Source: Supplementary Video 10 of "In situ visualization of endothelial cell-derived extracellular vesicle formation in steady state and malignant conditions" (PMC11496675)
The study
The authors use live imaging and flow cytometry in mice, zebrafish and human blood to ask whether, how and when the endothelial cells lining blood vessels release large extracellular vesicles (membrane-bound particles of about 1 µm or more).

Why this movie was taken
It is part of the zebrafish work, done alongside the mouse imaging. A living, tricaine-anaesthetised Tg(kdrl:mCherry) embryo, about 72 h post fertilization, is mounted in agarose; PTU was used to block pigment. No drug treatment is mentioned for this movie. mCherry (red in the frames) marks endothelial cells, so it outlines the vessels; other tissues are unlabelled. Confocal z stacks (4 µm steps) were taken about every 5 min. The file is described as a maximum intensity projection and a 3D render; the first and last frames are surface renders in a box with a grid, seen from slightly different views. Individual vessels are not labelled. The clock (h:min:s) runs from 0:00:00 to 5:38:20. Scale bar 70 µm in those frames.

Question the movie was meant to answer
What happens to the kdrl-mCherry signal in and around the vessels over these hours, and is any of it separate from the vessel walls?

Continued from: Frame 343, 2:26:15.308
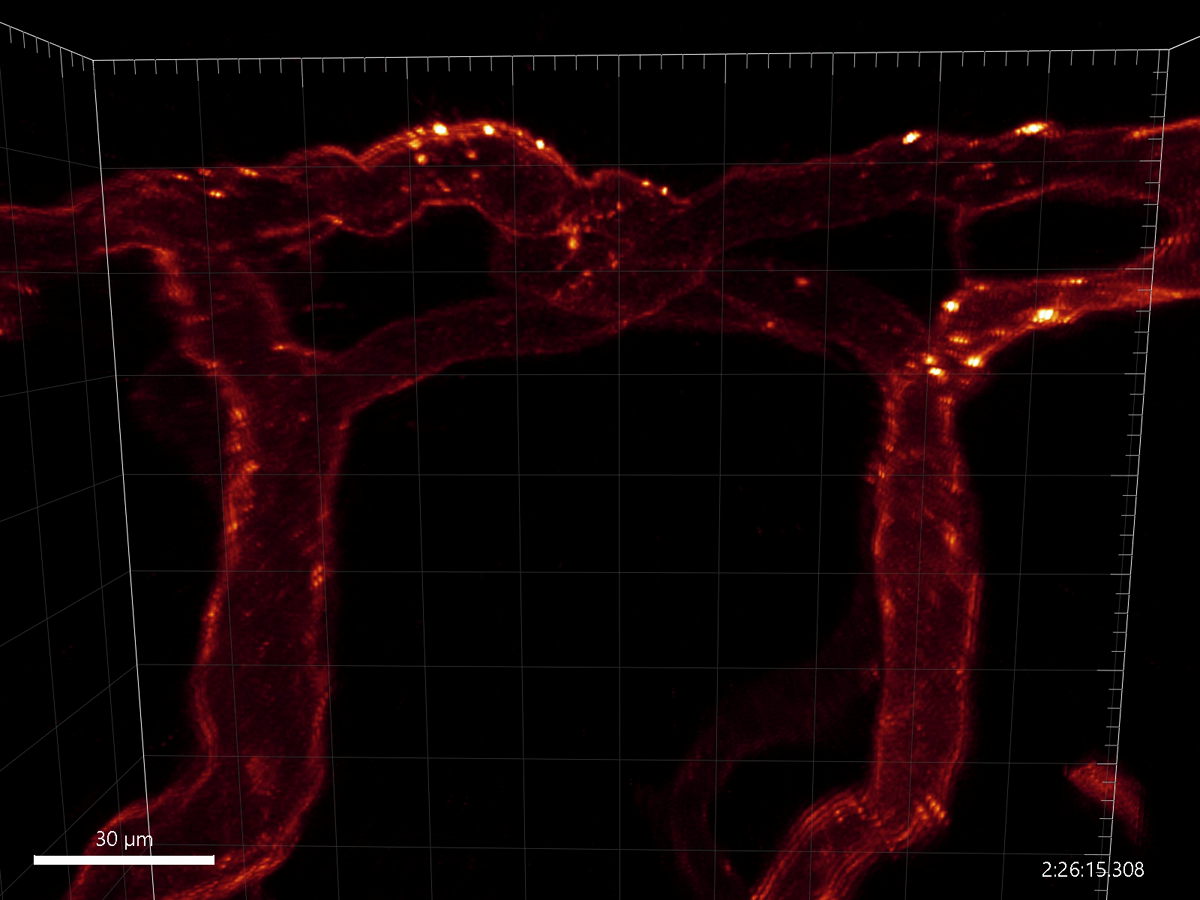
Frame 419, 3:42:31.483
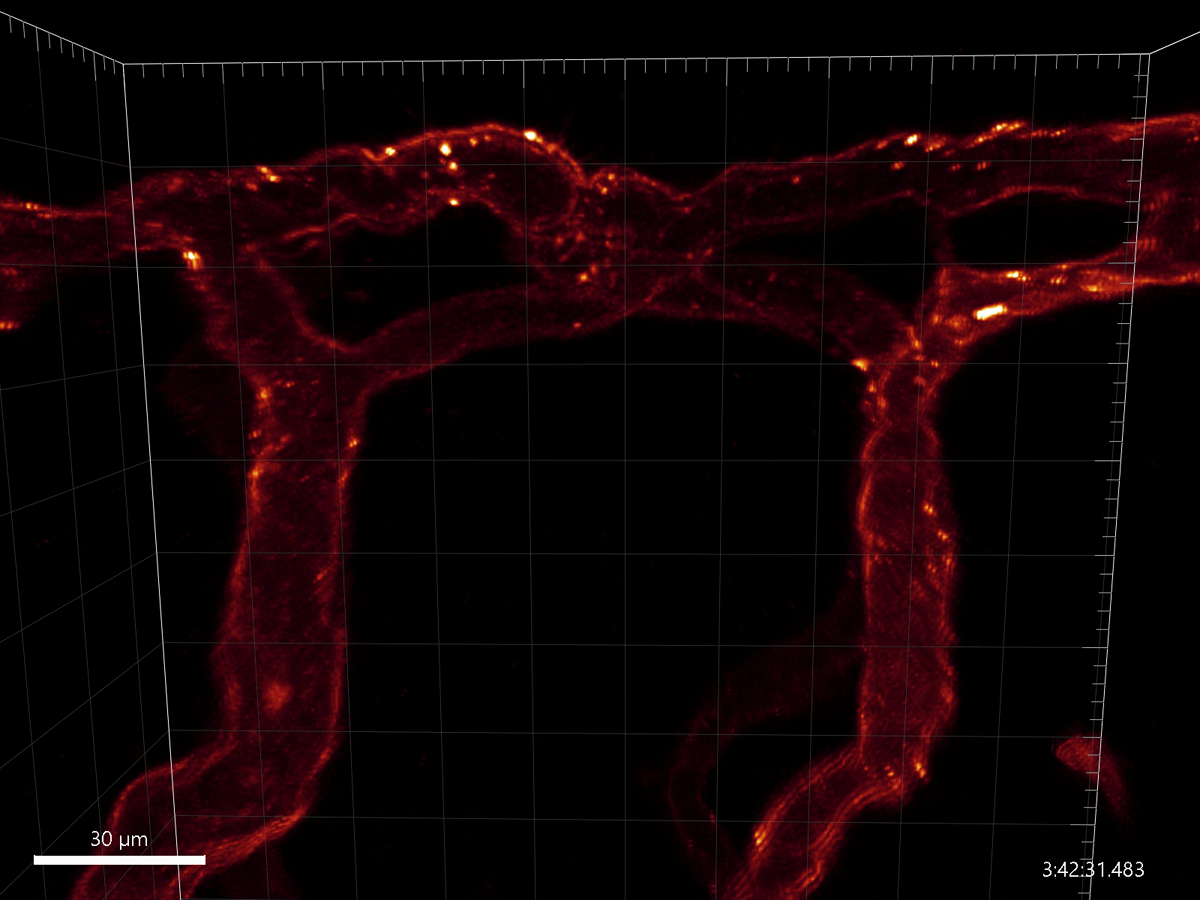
The endothelium still holds its mCherry-rich compartments inside the walls and redistributes them over this 76 minutes, with no convincing shedding. At the junction of the thinner intersegmental vessel with the dorsal anastomosis, a tight cluster spreads along the branch and toward the vessel's shoulder, then thins out. A bright compartment in the branch and, from about 2:39, one at the shoulder recur at nearly the same places. This suggests that some organelles, probably lysosomes, are long-lived and anchored, while others move or change, although identity between samples is unproven.

The vessel's neck holds steady at about 13 µm between its outer edges, and the tube below stays near 16 µm, so nothing here suggests constriction. A diffuse patch persists in the wider vessel's lower wall, possibly the thicker, perinuclear part of an endothelial cell.

A striped bright streak crosses that vessel's base only once, near 2:39; a passing labelled body or a scan artefact could produce it, so it is not evidence of release.

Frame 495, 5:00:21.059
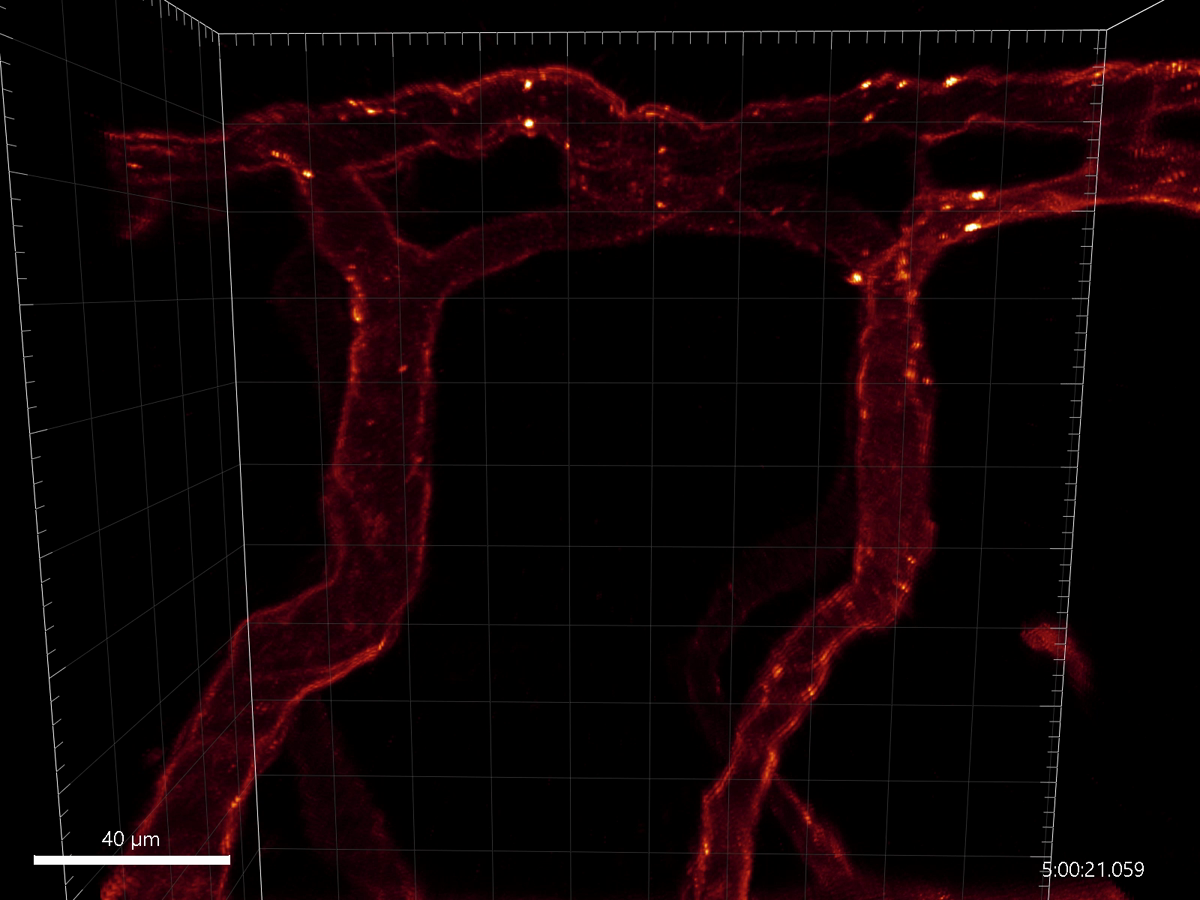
The endothelium keeps the network connected and its mCherry-rich puncta moving within the walls, and again nothing is seen to leave. Near 4:08 the thinner intersegmental vessel seems to bear a flap about 5 µm long, but this looks like the wall itself caught in motion. At the same level the wall is missing from its usual place, the opposite wall's edge shifts the same way, and the displacement begins abruptly and then eases back. The wall is normal at the time points about 6 minutes before and after, with no fragment beside it. A brief twitch of the embryo during scanning fits best; a short-lived protrusion fits less well.

The compartment at that vessel's shoulder recurs throughout, which supports a long-lived, anchored organelle, while puncta in the adjoining branch regroup until two bright ones sit near opposite walls.

The vessel's neck stays near 13 µm between outer edges and the tube below near 15 µm, so its calibre is steady. The wider vessel's compact patch becomes diffuse, weakening my perinuclear reading. The dim body at the volume's edge stays put.

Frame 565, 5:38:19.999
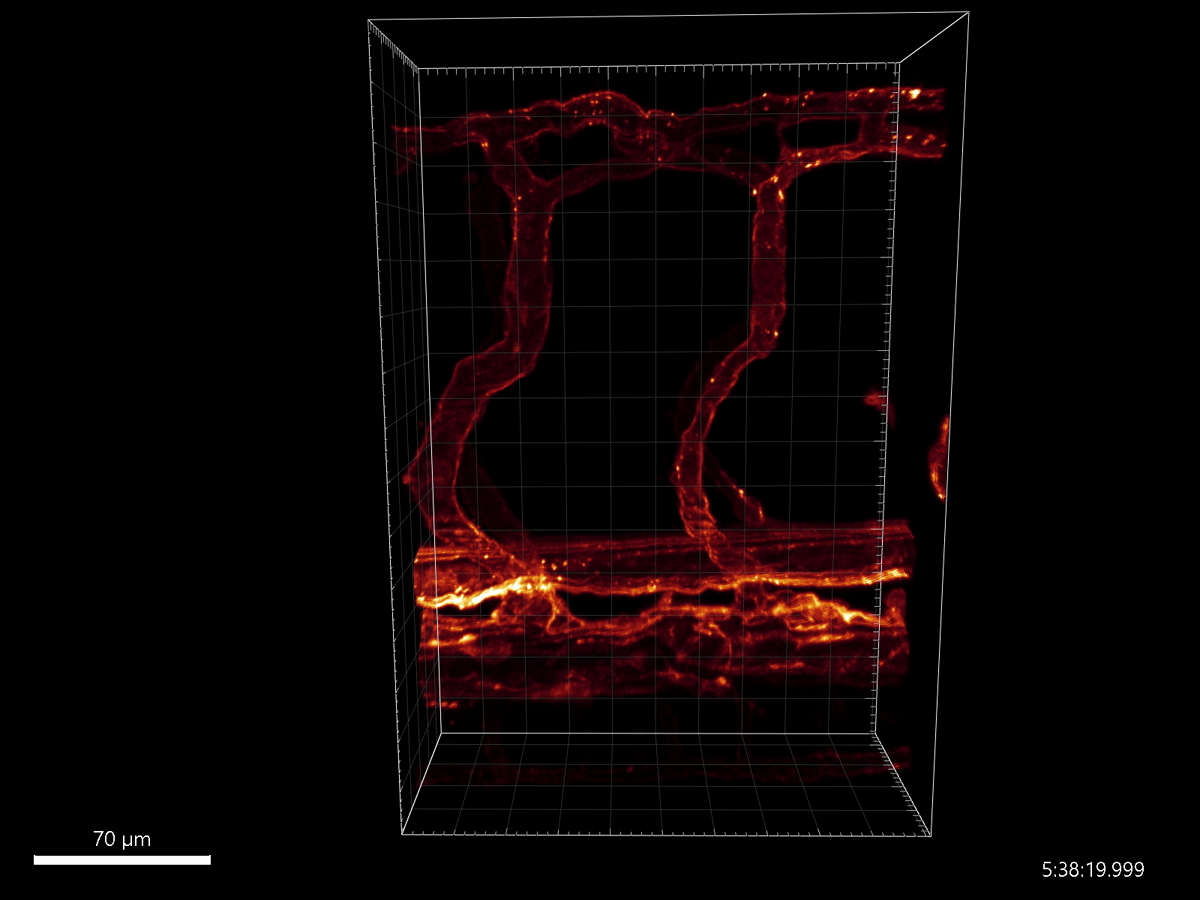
By the end the endothelium has kept both intersegmental vessels open and connected, with the thinner one still about 13 to 15 µm wide. Its mCherry-rich compartments keep reshuffling inside the walls: the facing pair of puncta in the dorsal arch is replaced by smaller spots, while the compartment at the thinner vessel's shoulder recurs. Once the clock stops at 5:38, only the viewpoint retreats.

The bright separate body seen at time zero is already missing beside the thinner vessel when that region returns to view at about 5:05. It may have moved away, as a phagocyte could, or been cleared or hidden behind a vessel.

At the volume's edge, a bright convex piece about 10 by 35 µm now stands where only a dim 4 by 7 µm sliver showed at time zero. It lies one segment beyond the thinner vessel, level with that vessel's bend, so it is probably the next intersegmental vessel's bend entering the volume as the trunk grew or shifted, not a released fragment.

Small bright puncta dot the aorta beside the wider vessel's base; in projection, they could lie in the wall, in the lumen or just outside. Both near vessels run down the aortic flank to the aorta–vein cleft, strengthening venous links.

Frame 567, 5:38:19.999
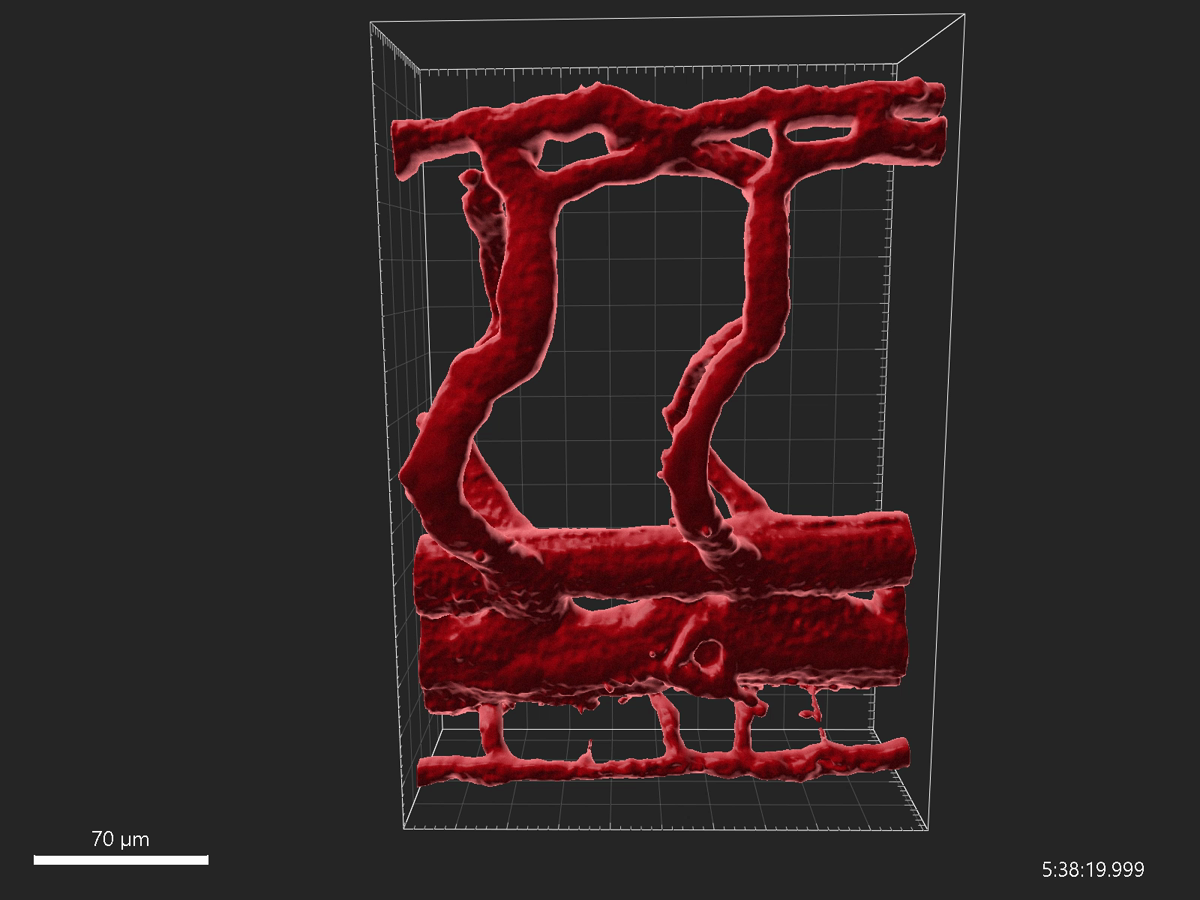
The endothelium does not change here: the clock is stopped, and mCherry is again shown as a surface, which can now be compared with time zero. Ventrally, the network has gained a connection. Where a spike from the vein faced one from the probable gut vessel, a complete branch now joins them, about as bright as its older neighbour. At the next matching site, a short vein spike has become a very thin, knobby strand that nearly reaches the gut vessel. Sprouting and contact fit best, though the new branch could be a faint link that thickened. In other zebrafish work, gut vessels come from angioblasts in the vein's floor (PMC4689221).

Dorsally, the near intersegmental vessels remain continuous, with attached knobs of roughly 3 to 5 µm, though not necessarily the original ones. The beaded process, 25 to 30 µm long at the start, is not visible and probably retracted, although fragmentation or failure to cross the surface threshold is possible.

A slit has opened between aorta and vein beside the wider vessel's base, and the loop on the vein's flank, now a clear ring, resembles a small vascular bypass. A tiny rounded body beside it has unclear attachment. The surface omits the separate-looking bodies at the volume's edge, so its clean appearance cannot rule out released vesicles.

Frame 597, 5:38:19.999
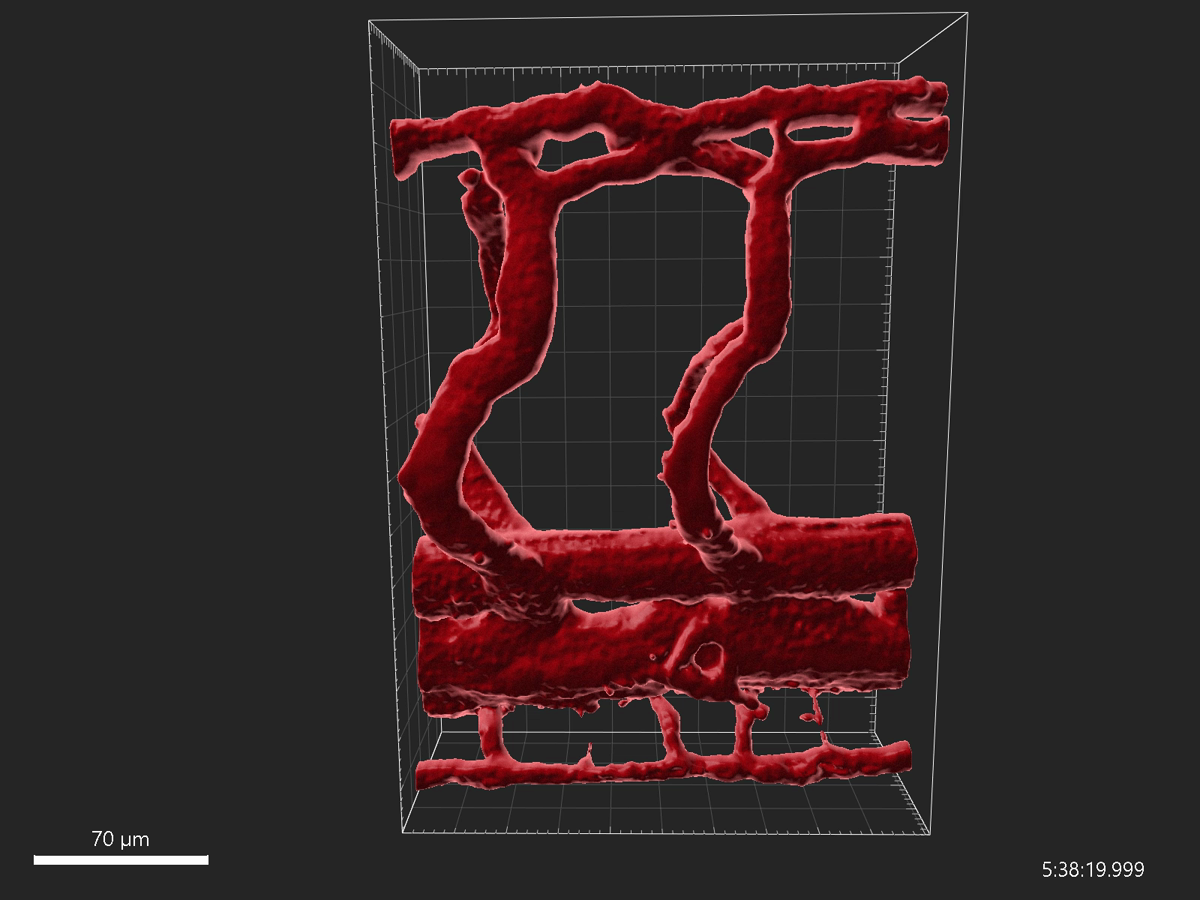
The endothelium has not changed: the clock is stopped and the viewpoint only rocks slightly, so nothing has grown, retracted or been released.

On the thin ventral strand, a side knob of about 4 µm seems joined by a narrow neck from some angles and nearly separate from others. It is therefore best read as a bleb or short side branch whose neck falls near the surface threshold, although a vesicle resting there is possible. A spike about 8 µm long on the probable gut vessel points toward the vein, as a sprout or a pruning remnant might. The far-side partner of the wider intersegmental vessel shows a blunt, knobbed dorsal end. Its link to the anastomosis may be too dim, hidden or outside the volume, and regression cannot be concluded.

Overall, the vessels stay intact with active surfaces, but these frames capture no clear shedding event.

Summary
Endothelial cells form the walls of this 3-day trunk circulation: dorsal aorta, posterior cardinal vein, intersegmental vessels, dorsal anastomosis and a probable gut vessel. All frames up to the first close-ups are at 0:00, with only the viewpoint changing. The cells then already bear knobs of about 3 to 5 µm and one beaded process of 25 to 30 µm. The intensity view at 0:00 shows mCherry in thin walls and in 1 to 2 µm puncta, probably endosomes or lysosomes. From 0:00 to 5:38 the puncta regroup within the walls while the vessels sampled in close-up stay open, connected and steady in calibre (the thinner one about 13 to 16 µm). A flap of about 5 µm near 4:08 is most likely the wall displaced by a twitch during scanning. By 5:38 the beaded process is no longer visible and knobs are still present. Ventrally, a facing pair of spikes at the start is replaced by a bridge between vein and gut vessel, so the network gained a connection, although the trunk's main plan is unchanged. The vessels' bends shift several µm along the trunk, and the next segment's vessel probably enters the volume's edge.

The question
Partly. Most mCherry stays in vessel walls, as puncta that move, and in attached knobs. One bright body of about 7 by 11 µm, in the intensity frames at 0:00, looks separate from every wall, but its origin is unseen. It was out of view during the close-ups and is gone when its site returns at about 5:05. No other free body appears in the dorsal intersegmental space sampled in between; the pieces at the volume's edge are probably cut-off vessels. The final surface also shows tiny bodies beside the vein's loop and the thin ventral strand, whose necks may lie below threshold. The surface omitted the bright body, so it cannot count free material. No frame captures a bleb detaching, and 4 µm z steps with 5-minute intervals could miss it.

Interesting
1. Vein and gut vessel gain a link. Opposing spikes at 0:00 correspond in position to a complete branch at 5:38, as bright as its older neighbour, and a neighbouring vein spike becomes a thin, nearly complete strand. This favours sprouting and fusion over pruning, and gut vessels are known to come from the vein's floor (PMC4689221). Fairly confident that the link strengthened; a trace of signal in the gap at 0:00 means a very thin link may have existed. Test: continuous imaging with a junction or lumen marker.

2. The vein's flank has a slit-like pit at 0:00 and a clear ring-shaped opening at 5:38, and a slit opens between aorta and vein nearby. A bypass loop may be forming, or a pillar splitting the vessel. Low to moderate confidence, because thresholding could alter the holes. Test: unsmoothed optical sections with labelled blood cells or microangiography.

3. Bright puncta are concentrated in parts of the dorsal anastomosis, and one recurs at the thinner vessel's shoulder. This could mean local lysosomal storage of mCherry. Moderate confidence that the pattern is real, low on identity. Test: lysosomal and membrane markers, imaged every few seconds. The same imaging with a macrophage reporter could show whether the separate body is a phagocyte.

